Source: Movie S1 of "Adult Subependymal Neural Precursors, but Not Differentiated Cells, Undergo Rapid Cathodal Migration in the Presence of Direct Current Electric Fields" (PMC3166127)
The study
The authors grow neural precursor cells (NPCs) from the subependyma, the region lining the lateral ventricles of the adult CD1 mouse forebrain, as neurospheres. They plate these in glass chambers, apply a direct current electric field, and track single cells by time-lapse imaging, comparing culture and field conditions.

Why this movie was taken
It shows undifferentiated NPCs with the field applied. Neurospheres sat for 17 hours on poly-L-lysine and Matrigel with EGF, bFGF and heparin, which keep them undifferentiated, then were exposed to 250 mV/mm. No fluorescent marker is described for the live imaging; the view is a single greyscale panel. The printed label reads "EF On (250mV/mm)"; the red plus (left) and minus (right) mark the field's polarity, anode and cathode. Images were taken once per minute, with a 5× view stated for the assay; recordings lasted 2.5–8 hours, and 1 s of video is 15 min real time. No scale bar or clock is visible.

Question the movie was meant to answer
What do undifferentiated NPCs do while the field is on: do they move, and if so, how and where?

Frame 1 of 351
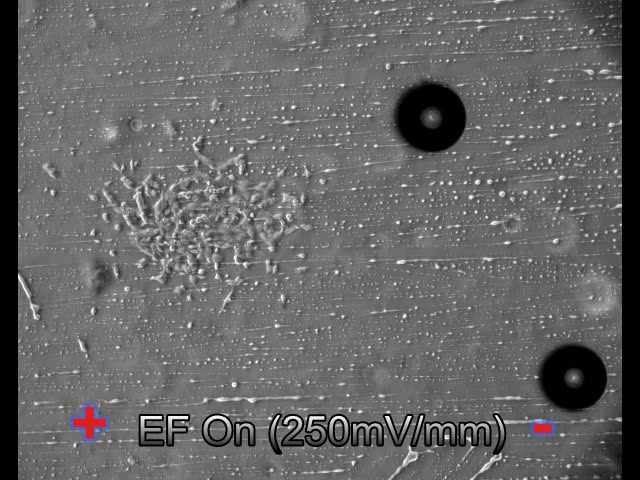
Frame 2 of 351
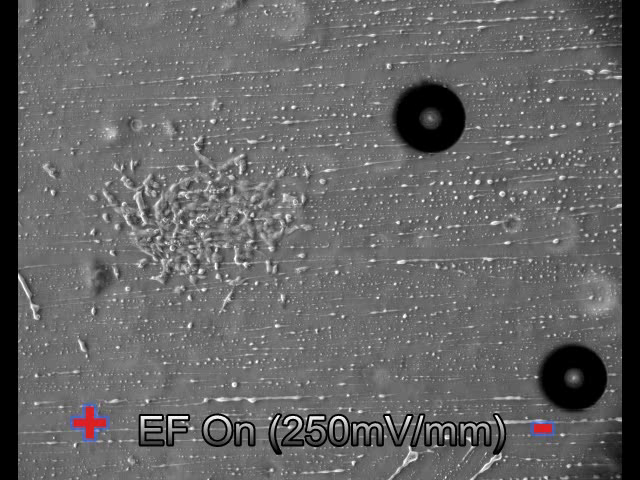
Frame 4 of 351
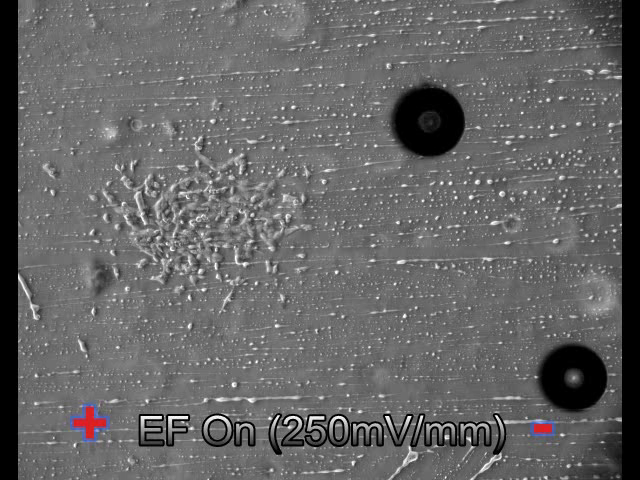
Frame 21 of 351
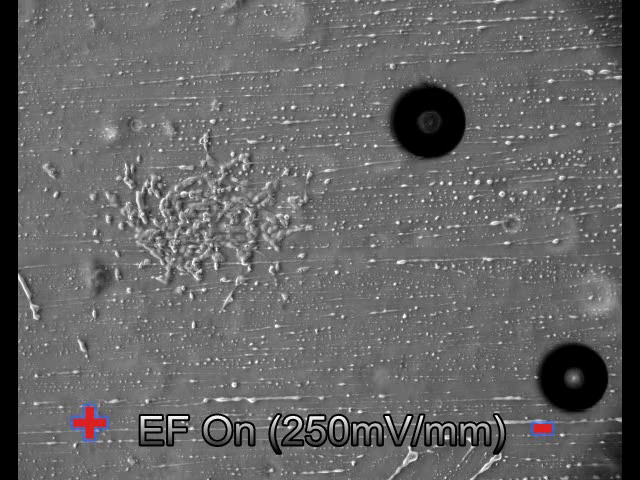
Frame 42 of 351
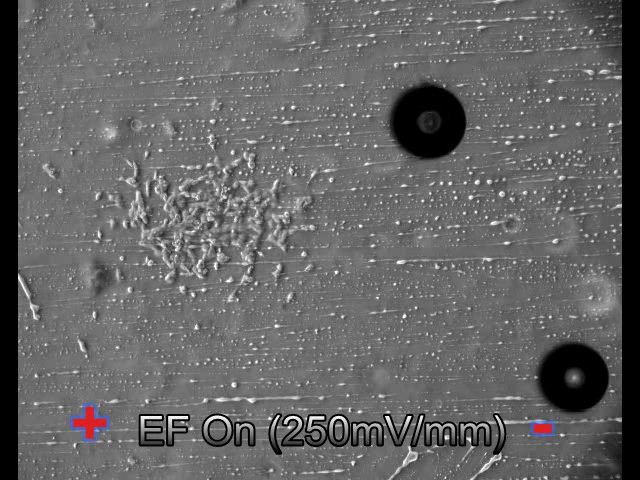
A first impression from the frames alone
A stalled precursor seems to resume migrating when a partner touches it and to stall again when the partner leaves. Seen: the small rounded cell edges toward the cathode during about the first 30 frames, then stays nearly in place until the angular cell arrives around frame 101-106. The joined pair then advances steadily until about frame 290. After separation (291-304) one body keeps moving while the lower rounded one barely gains ground until near the end. Inference: a weakly motile cell may be towed by, or reactivated through contact with, a migrating neighbour. This would be a contact-dependent component of the response that population averages of single cells would miss. Identity is uncertain while the two are joined, and the initial solo movement shows that the small cell is not intrinsically immotile.

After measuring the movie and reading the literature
Stalled precursor restarts before its neighbour visibly touches it
In one pair of brain precursor cells in an electric field, the stalled cell began moving again before its neighbour's body visibly reached it, so body contact did not start that restart, although what did remains unknown.

The first reader saw a small rounded precursor creep toward the cathode, stop, move off with a neighbour, and stop again once they parted. The stop-and-go movement is real in this one pair. The order of events is not as described, and the contact idea rests on that order.

What failed comes first. I looked for isolated cells that pause and restart alone in the other field movies. A 2D count flags 49 of 439 moving tracks, 8 apparently without a close neighbour, but none of the three I inspected is clean: they are a merging pair, a cell with a faint link to another, and a cell against others. In S8 the 15 loneliest cells are slower and pause more than crowded ones, which favours a neighbour effect, though counter-flow and rounded cells confound it; S4 speeds go the other way. Contact events could not be scored at all, because cells merge.

What is seen: drift is at most 0.2 px and beads jitter under 0.1 px. Alone, the small cell travels at 23 px per 100 frames until about frame 37, then holds during frames 50-80. It restarts at frame 80.5-81.5 (intervals 79-83) and gains over 3 px by frame 98. The gap between the bodies fills only at frames 100-102. Restart thus precedes visible body contact by about 20 frames, one of the first reader's own refutation criteria.

The stall also comes too early. The lower body slows near frame 240 while joined; the bodies draw apart at about 261-273. Joined speed, 17-26 px per 100 frames, is no higher than solo speed. The late body then restarts without visible contact, but its identity is unknown because the two form one blob at frames 120-165.

What is inferred: the cell probably pauses and restarts by itself while a faster cell catches up, about 55%. The cause is untested. A thin process or signal remains possible, since the neighbour is near and its tail retracts just before restart. A Matrigel streak may explain the late stall.

The parts of the source paper I read do not describe pauses or contacts, and its figures for this condition give summaries or untimed paths. Saltatory migration is known for neuroblasts of this niche, and contact-enhanced migration for oligodendrocyte progenitors. One event adds little to either.

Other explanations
1) A thin process or short-range signal from the approaching cell, about 20%. For: proximity and tail retraction just before restart; a faint link between cells with bodies some 24 px apart is visible in S8; S8 lone cells pause more. Against: the cell moved solo in f1-37, slowed while joined, and no process is seen at f80-98.
2) Local substrate, about 15%. For: the late stall sits beside a bright Matrigel streak/bead near (367,164). Against: no comparable object at the first stall.
3) Towing or reactivation by body contact, about 8%. For: steady advance of the pair after f106. Against: restart precedes body contact, slowing precedes separation, no speed gain in contact. Help after contact is not excluded.
4) Identity swap or division while merged, about 2% as the whole account. Possible for the late body; it does not affect the early restart timing.

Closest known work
Nearest: PMC2780296 (passages opened): adult mouse SVZ neuroblasts in slices move in a saltatory way. Same: stop-and-go in cells of this niche. Differs: slices, no field, neuroblasts; stem/progenitor cells were stationary there. What is left as new is only one stop-and-go instance in cultured NPCs in a field.
PMC7556871 (passages opened): RMS neuroblasts alternate migratory and stationary phases linked to ATP/ADP and autophagy. Differs: tissue, no field.
PMC13542502 (passages opened): contact with neuroblasts raises speed of V-SVZ-derived OPCs (11 cells compared with and without contact). Same: contact-help idea. Differs: heterotypic, no field; OPC-OPC contact was not seen.
PMC12044391 (passages opened): pair contacts during corneal epithelial electrotaxis. Differs: cell type and measures.
PMC4413998 (keyword passages only): same group's biphasic stimulation; no passage on contact or pauses returned.
PMC9582662 (abstract only): osteoblast model in which cell-cell interactions promote directed electrotaxis.

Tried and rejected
First lower-body tracker locked onto the static bead at (367,164); discarded for background-subtracted tracks. Drift and bead jitter rejected as cause of the restart. Repeated frames stretch time but do not reorder events. Speed against neighbour distance: no consistent sign. The x-only pause count was replaced by a 2D count, whose pause criterion does detect the small cell's own pause (27 frames meet it); but 0 of 3 inspected isolated hits was clean, so neither count is used as evidence for spontaneous pausing. A folder 'other6' that I had not opened appeared in a listing and was not used. Movies S6, S7 and S9 were not examined.

